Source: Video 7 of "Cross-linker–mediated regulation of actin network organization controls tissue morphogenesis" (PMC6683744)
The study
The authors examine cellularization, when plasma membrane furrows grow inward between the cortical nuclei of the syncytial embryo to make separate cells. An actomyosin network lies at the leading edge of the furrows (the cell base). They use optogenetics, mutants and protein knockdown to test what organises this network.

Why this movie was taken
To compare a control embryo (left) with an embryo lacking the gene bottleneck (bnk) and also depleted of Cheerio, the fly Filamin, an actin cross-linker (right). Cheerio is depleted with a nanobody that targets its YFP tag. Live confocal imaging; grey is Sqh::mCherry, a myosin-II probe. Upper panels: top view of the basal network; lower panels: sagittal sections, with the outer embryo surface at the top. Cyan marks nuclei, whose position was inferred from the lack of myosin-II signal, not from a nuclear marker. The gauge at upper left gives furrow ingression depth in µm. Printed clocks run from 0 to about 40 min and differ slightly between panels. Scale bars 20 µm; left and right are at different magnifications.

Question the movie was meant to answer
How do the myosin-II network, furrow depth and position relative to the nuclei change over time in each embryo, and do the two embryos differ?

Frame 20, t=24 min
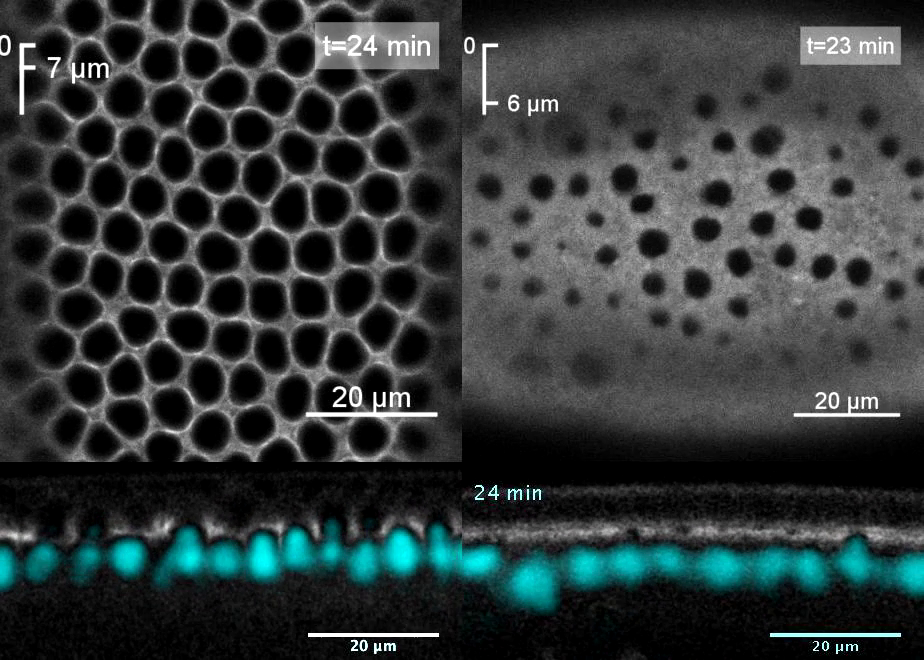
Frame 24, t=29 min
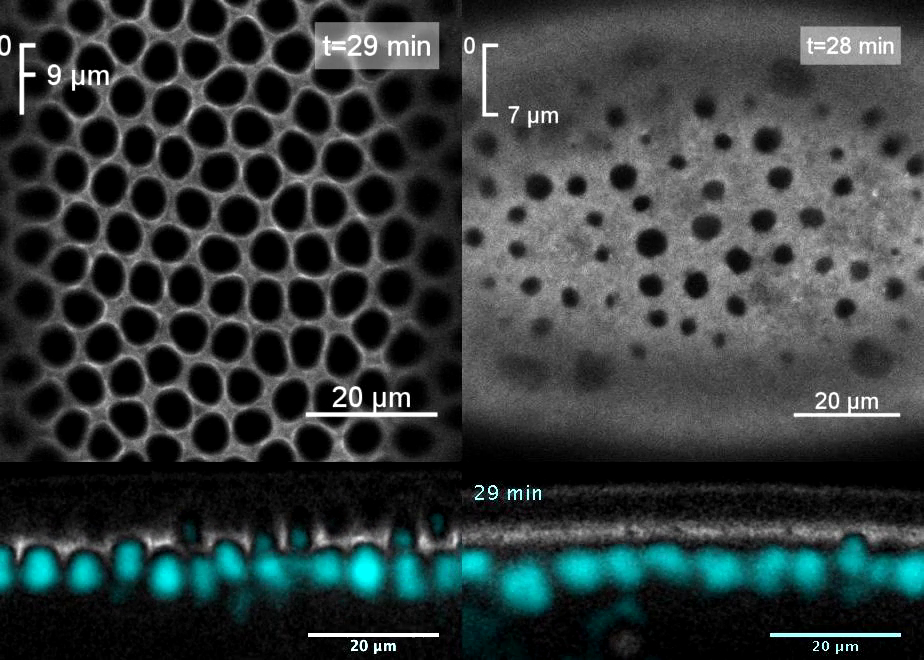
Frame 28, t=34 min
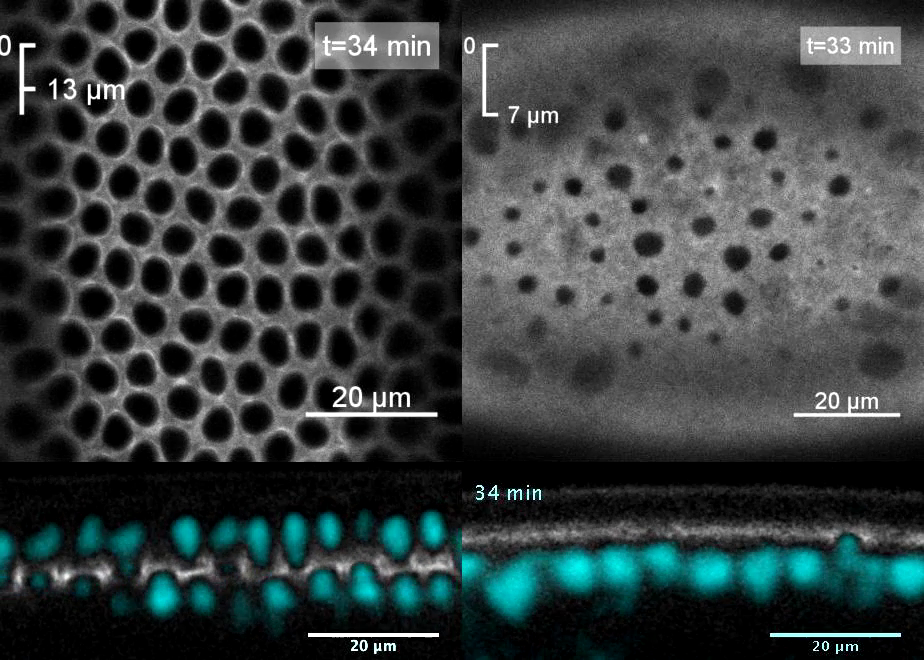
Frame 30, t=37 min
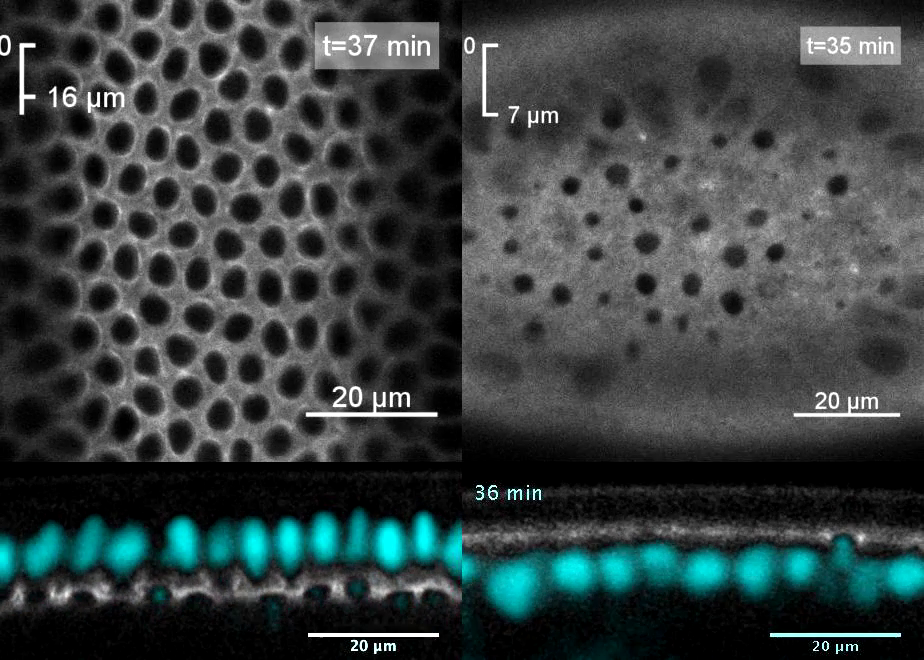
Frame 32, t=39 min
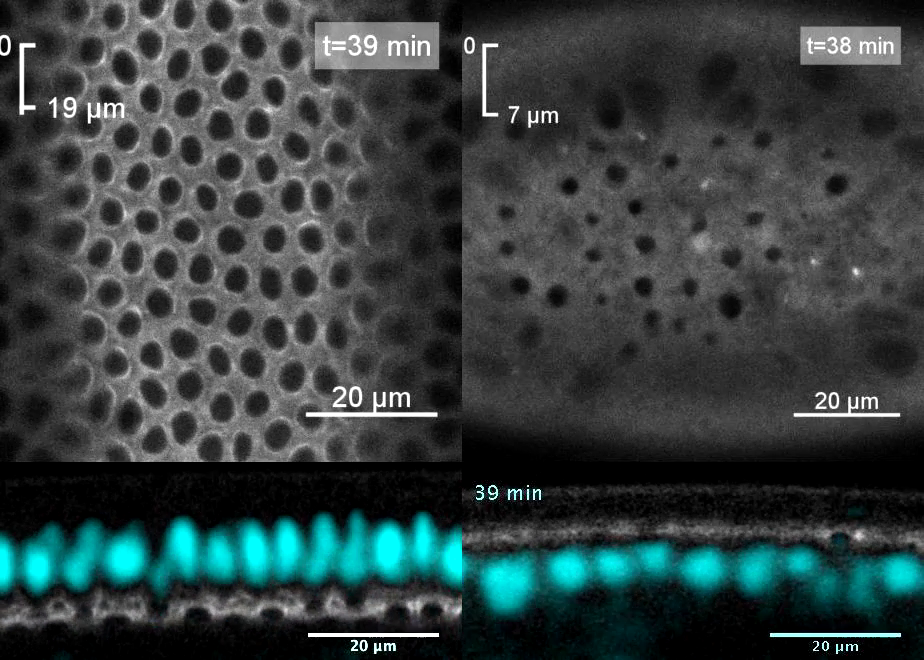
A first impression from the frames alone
Two rows of inferred nuclear bodies coexist during front passage and exchange signal, with little visible bodily movement. Seen: from about 27 min small, dim bodies appear above the front while large bodies remain below it. At 32-34 min there are two rows with roughly similar numbers of bodies. The upper row then brightens in place while the lower row sinks with the front and fades by 37 min. A single layer of nuclei sliding through rings should give one body per cell. Inference: each elongated nucleus may look split because ring fluorescence at its waist hides the middle, or nuclei may be truly dumbbell-shaped during passage. The lower row may also be largely myosin-poor cytoplasm pushed down by the front. Which reading holds decides whether nuclei are squeezed, pulled up or simply bypassed.

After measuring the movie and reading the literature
Two nuclear rows are probably a colouring artefact
In one control fly embryo the inferred nuclei briefly look like two rows trading brightness, but the upper 11 were already in place before they were coloured, so the picture fits one fixed layer of nuclei being passed by the membrane front, with the lower row still not fully identified.

Two tests that this reading needs are missing. No chromatin marker shows control nuclei during front passage, and the sideways offset between the two rows could not be explained from the data. The claim is limited to one control embryo in Video 7, supported by one other control, Video 2.

The two rows of cyan bodies are there: 11 above and 11 below the front in frames 27-28. The upper row brightens while hardly moving to frame 28, and the lower row sinks about 5 µm and fades. It is not an exchange, because total cyan dips and then doubles.

Cyan is inferred from missing myosin, so I looked at the myosin itself. Of the 11 columns that become the upper row, 9-11 are already dark above the front in frames 22-26. Only 3, 1 and 6 of them are coloured at frames 22, 24 and 26, and all 11 at frame 28. The same sideways pattern lies below the front in frames 10-16 (r=0.73-0.89). These nuclei kept their places while the front passed. The lag was fitted and regular spacing lets some random lags do as well, so I rely on the small, steady lag as much as on the count.

Control Video 2, uncoloured, shows one dark column per cell through the front, matching above and below in 61 of 65 column-frames. A simple darkness map turns those columns into two rows that trade brightness (above 236 to 932, below 678 to 214). So a display of this type can make the effect. The simulated lower row rises again afterwards (522), and Video 2 register stays high after passage, so blur contributes. Matching is weaker in the knockdown and double-mutant movies V4, V5 and V8, and I make no claim for them.

Against a simple split, upper bodies in Video 7 have a lower partner within 1 µm in only 9 of 42 body-frames, and the upper columns cannot be traced below the front in frames 23-26. An oblique or thick section through neighbouring cell rows would do this, but that is untested. The lower pattern also follows the front after nuclei are above it, so part of it may be ring lumen or myosin-poor space.

One layer of nuclei being passed by the front is established. Pinched nuclei are known in bnk and Graf mutants. The two-row picture is printed in Fig 6M without comment; Fig S3C shows a plain front passage. Nothing new in biology remains, only a caution about using this colouring to time nuclei near the front.

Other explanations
1. Ring glare hides the waist of each nucleus, so one nucleus looks like two. For: V2 columns straddle the front (61/65). Against: in V7 only 9/42 upper bodies have a lower partner within 1 µm. 0.4 as a contributor.
2. Lower row is partly myosin-poor cytoplasm or ring lumen carried with the front. For: it sinks with the front, and its pattern persists below after nuclei are above (r about 0.7 at fr 31-32). Against: before passage real nuclei lie there (10-11 of 11 columns, fr 10-16). Untested for content. 0.6 as a contributor.
3. Truly dumbbell-shaped control nuclei. For: Histone-RFP nuclei pinched at the front in bnk-/- (Fig 6E), a mutant. Against: no obvious neck in V2 columns by eye; waist width was not measured. 0.07.
4. Two real nuclear layers, or bodily upward movement. For: V7 rows are out of register and untraceable through the front at fr 23-26. Against: same x-positions at fr 10-16 and fr 30, 35; one column per cell in V2. 0.05.
5. Slice or sample drift changes which cells are seen. For: correlation dips at fr 20-21 (0.82, lag -2) and 27-29. Against: total drift in that span is only a few px. 0.25 as a contributor to the offset.

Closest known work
Nearest: PMC4958320 (He et al. 2016; opened by keyword). It reports the front passing about one-third of nuclear length at 20 min, rings resolved at 30 min: one nuclear layer progressively passed. No two-row display.
PMC6683744 (source; read by keyword, figures viewed): same movie, two rows visible in Fig 6M without comment.
PMC8081525 (GRAF 2021; opened by keyword): nuclei elongate in mid cellularization; bottleneck nuclei when rings constrict early in Graf-depleted embryos, not controls.
Left as new: no biology. Only a caution that this colouring marks nuclear tops minutes late (dark in 9-10 of 11 columns, coloured in 1-3 of 11, at fr 22-24).

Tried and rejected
- Matching the sagittal front to a top-view row: best row jumped (r 0.28-0.69 over 340 rows); would have tested the oblique-section idea, which stays untested.
- Column darkness without drift correction had mixed signs (fr 22, columns 29.9 vs 15.5 between, against my reading); after lag alignment 14.5 vs 62.6. The lag is fitted, so counts are given with a random-lag comparison.
- Random-lag maxima reach 0.70-1.00, so column counts alone are weak evidence; the claim rests on consistent small lags (2-12 px) across frames.
- Front finding failed before fr 14 and at fr 32-33 in V7, in early V2, V4, V8 and V2 fr 20-21, and in V2 fr 7 and 10 of; not used. A check redid the V2 map on a larger crop.
- V3 scale was misread in a check, redone in a check.
- Column matching is weaker in the other genotypes: V4 42 of 61 column-frames (fr 13-17), V8 7/11 and 4/11 (fr 6-7), V5 7-8 of 12-13 per frame; V3 46 of 47. I do not claim single columns for V4, V5 or V8 by count.

